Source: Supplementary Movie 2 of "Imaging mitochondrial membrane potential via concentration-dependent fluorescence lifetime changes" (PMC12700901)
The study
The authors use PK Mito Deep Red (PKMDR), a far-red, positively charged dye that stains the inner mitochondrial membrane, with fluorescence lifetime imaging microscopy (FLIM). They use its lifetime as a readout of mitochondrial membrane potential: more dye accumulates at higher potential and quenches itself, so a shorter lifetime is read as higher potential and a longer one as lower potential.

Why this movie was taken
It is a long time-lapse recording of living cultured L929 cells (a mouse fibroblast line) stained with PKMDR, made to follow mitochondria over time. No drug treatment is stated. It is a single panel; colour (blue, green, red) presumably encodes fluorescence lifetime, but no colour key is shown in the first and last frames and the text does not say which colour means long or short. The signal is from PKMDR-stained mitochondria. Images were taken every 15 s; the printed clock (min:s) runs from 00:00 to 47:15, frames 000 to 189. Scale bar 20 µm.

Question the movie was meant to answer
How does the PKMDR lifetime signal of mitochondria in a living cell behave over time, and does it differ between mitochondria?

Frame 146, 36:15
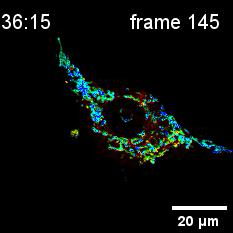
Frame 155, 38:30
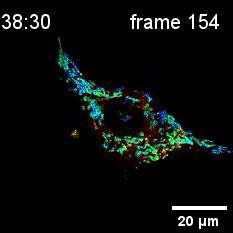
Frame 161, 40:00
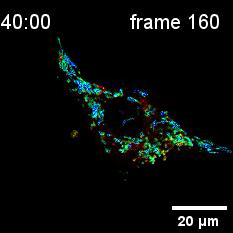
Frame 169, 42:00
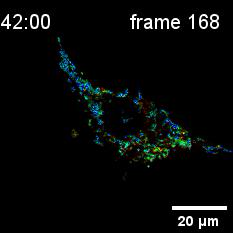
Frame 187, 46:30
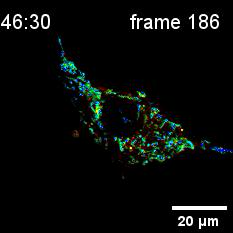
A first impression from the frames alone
One or two mitochondria switch to long lifetime, brighten, blur and vanish while adjacent threads are unaffected. Seen: at the base of the lower process, elongated bodies go from the usual range at 40:00 to long lifetime at 40:30 with sharp outlines, then blur and are nearly gone by 41:45. Neighbouring threads keep short lifetimes and the base stays sparse afterwards. Known: unquenching followed by dye loss predicts lifetime lengthening with brightening and then dimming. Inference: this is an all-or-none loss of potential in an electrically separate mitochondrion, without recovery. It contrasts with the partly reversible group events at 20:15 and 33:30, so there may be two outcomes, transient flicker and permanent collapse.

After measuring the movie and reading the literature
One mitochondrion abruptly loses its dye signal
In one living mouse cell, a single roughly 6 µm mitochondrial thread changed within 15-45 s from short to long dye lifetime, brightened briefly and then faded over about a minute while threads further along the same process kept their short lifetime, which fits, but does not prove, a local loss of membrane potential.

First, what is missing. This is one event, in one cell, in one movie. No matrix marker, decay fit or faster imaging exists to test it, and the one control that could show unquenching before loss, FCCP on isolated mitochondria, shows long lifetime and dimming but no brightening.

The event itself is real. At the base of the lower process a thread about 6 µm long is cyan, short lifetime, at 40:00. It is yellow along nearly its whole length at 40:15, red at 40:30-40:45, then blurs and fades by 42:00. On a fixed footprint, brightness runs 83, 113, 113, 107, 77, 50, 32 and reaches 15 at frame 169; the colour index runs 0.28, 0.59, 0.82, 0.94 and stays high until little is left. The red channel rises five-fold before the loss, which drift or mixing with background would not give. The size of the brightening depends on the measure and is secure only at 40:15. None of 8,001 shifted footprints matched the colour rise, though the best came close, 0.61 against 0.64, and the event footprint was chosen at its peak.

Two details of the first reading are wrong or too strong. The frame dims by a third over the same interval, so part of the fade is focus or brightness; corrected, the footprint still falls to about 30%. And the upper touching thread turns partly red 15 s later, by conversion or haze; only the distal threads stay spared.

The best explanation is local loss of membrane potential: dye concentrated enough to quench itself unquenches, then escapes. Figure 6 confirms red as long lifetime. The fall in potential, the electrical separateness and the cause are inferred. Photodamage after 40 minutes of scanning is possible, though this dye is gentle.

Permanence is not established. From frame 175 short-lifetime signal sits at the site at about 45% of its earlier normalised brightness, where neighbours visibly move in, and the movie ends five minutes later. The split into flicker and collapse fails: brightness kept after red bursts is a range, not two groups.

The source paper reports decreases 'followed by recoveries' in this movie, but its plots end at 2000 s and its ROIs lie elsewhere. The nearest paper opened shows single mitochondria in HeLa losing potential dye, with and without recovery shown, beside a structural co-stain; transient and permanent pore openings are also described.

Verdict: a clear example, n = 1, of a known kind of event.

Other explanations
1. Movement or defocus. Against, as the cause of the colour change: red rises about 5-fold on the same thread before any loss, and distal threads stay visible. For, as a cause of the vanishing: the frame dims by a third at 161-169 and threads shift constantly. About 3% for the colour change; about 40% as a contributor to the vanishing.

2. Overlap with long-lifetime haze (ER or plasma-membrane dye). Against: footprint red is only about 20 beforehand and the new red peaks on the thread, spreading later. About 5%.

3. High-conductance permeability transition with swelling. Fits the widening red area, but accumulation over 5 frames, 361 nm pixels and dye escape blur alike. About 25% as mechanism; not separable here.

4. Laser photodamage as trigger. Late event (40 min) under repeated 638 nm scanning; against, PKMDR's singlet-oxygen yield is the lowest tabulated. About 35% as trigger; untested.

5. Non-potential change (viscosity, polarity). Does not predict the dye loss. About 8%.

6. Display or lifetime-fit artefact. The change spans several frames and follows the thread; 0 of 8,001 null samples match, though the best reached 0.61 against 0.64. About 4%.

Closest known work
NEAREST OPENED: PMC6856616. In TMRE/MTG-stained HeLa, a single mitochondrion flickers, losing about 85% of TMRE and repolarizing in seconds; laser-hit mitochondria lose TMRE while MTG stays. Same: loss in one mitochondrion. Differs: intensity only, light-driven, with the structural co-stain missing here. What is left as new: one lifetime-colour sequence in an L929 cell without deliberate stimulus; no new mechanism.

PMC12700901 (source, opened): same cell and dye; decreases with recoveries; not this event.

PMC9146742 (opened): cardiomyocyte TMRM photon stress; transient and permanent pore openings already distinguished. Same: two-outcome idea. Differs: model, cell type, no lifetime.

PMC4244163 (opened): reversible TMRM flickering in myotubes; says movement out of focus can mimic depolarization.

PMC3587568 (opened): TMRM release with unquenching in neurons, lifetime differences tracking oscillations. Differs: whole-cell scale.

PMC8278022 (opened): spontaneous transient depolarization in single isolated mitochondria.

PMC10627182 (opened): light flash causes regional depolarization in cardiomyocytes, far-red dye.

PMC5404225 (abstract in search only): microbeam-targeted mitochondria lose TMRE locally, near instantly.

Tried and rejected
- Two discrete outcomes (flicker versus collapse): not supported. Among the 21 red components, post/pre normalised brightness runs as a range: 0.44 (this event), 0.53 (frame 135), 0.65 (68), 0.75 (44), 0.78 (159), 1.1 (110). Movement prevents telling recovery from replacement.
- A second collapse at the upper process, frames 159-165: real red streak, but in a crowded edge where the organelle cannot be followed. Not counted.
- Frame 44-46 edge flash and one-frame streak at 45: too brief or cut off to classify. Not counted.
- All fading due to focus: rejected; after whole-frame normalisation the footprint still falls to about 30%.
- 'Adjacent threads unaffected': rejected for the upper touching thread; kept for the distal process, apart from a small reversible rise, 0.21 to 0.29.
- FCCP control for transient brightening: came out negative at 15 s.

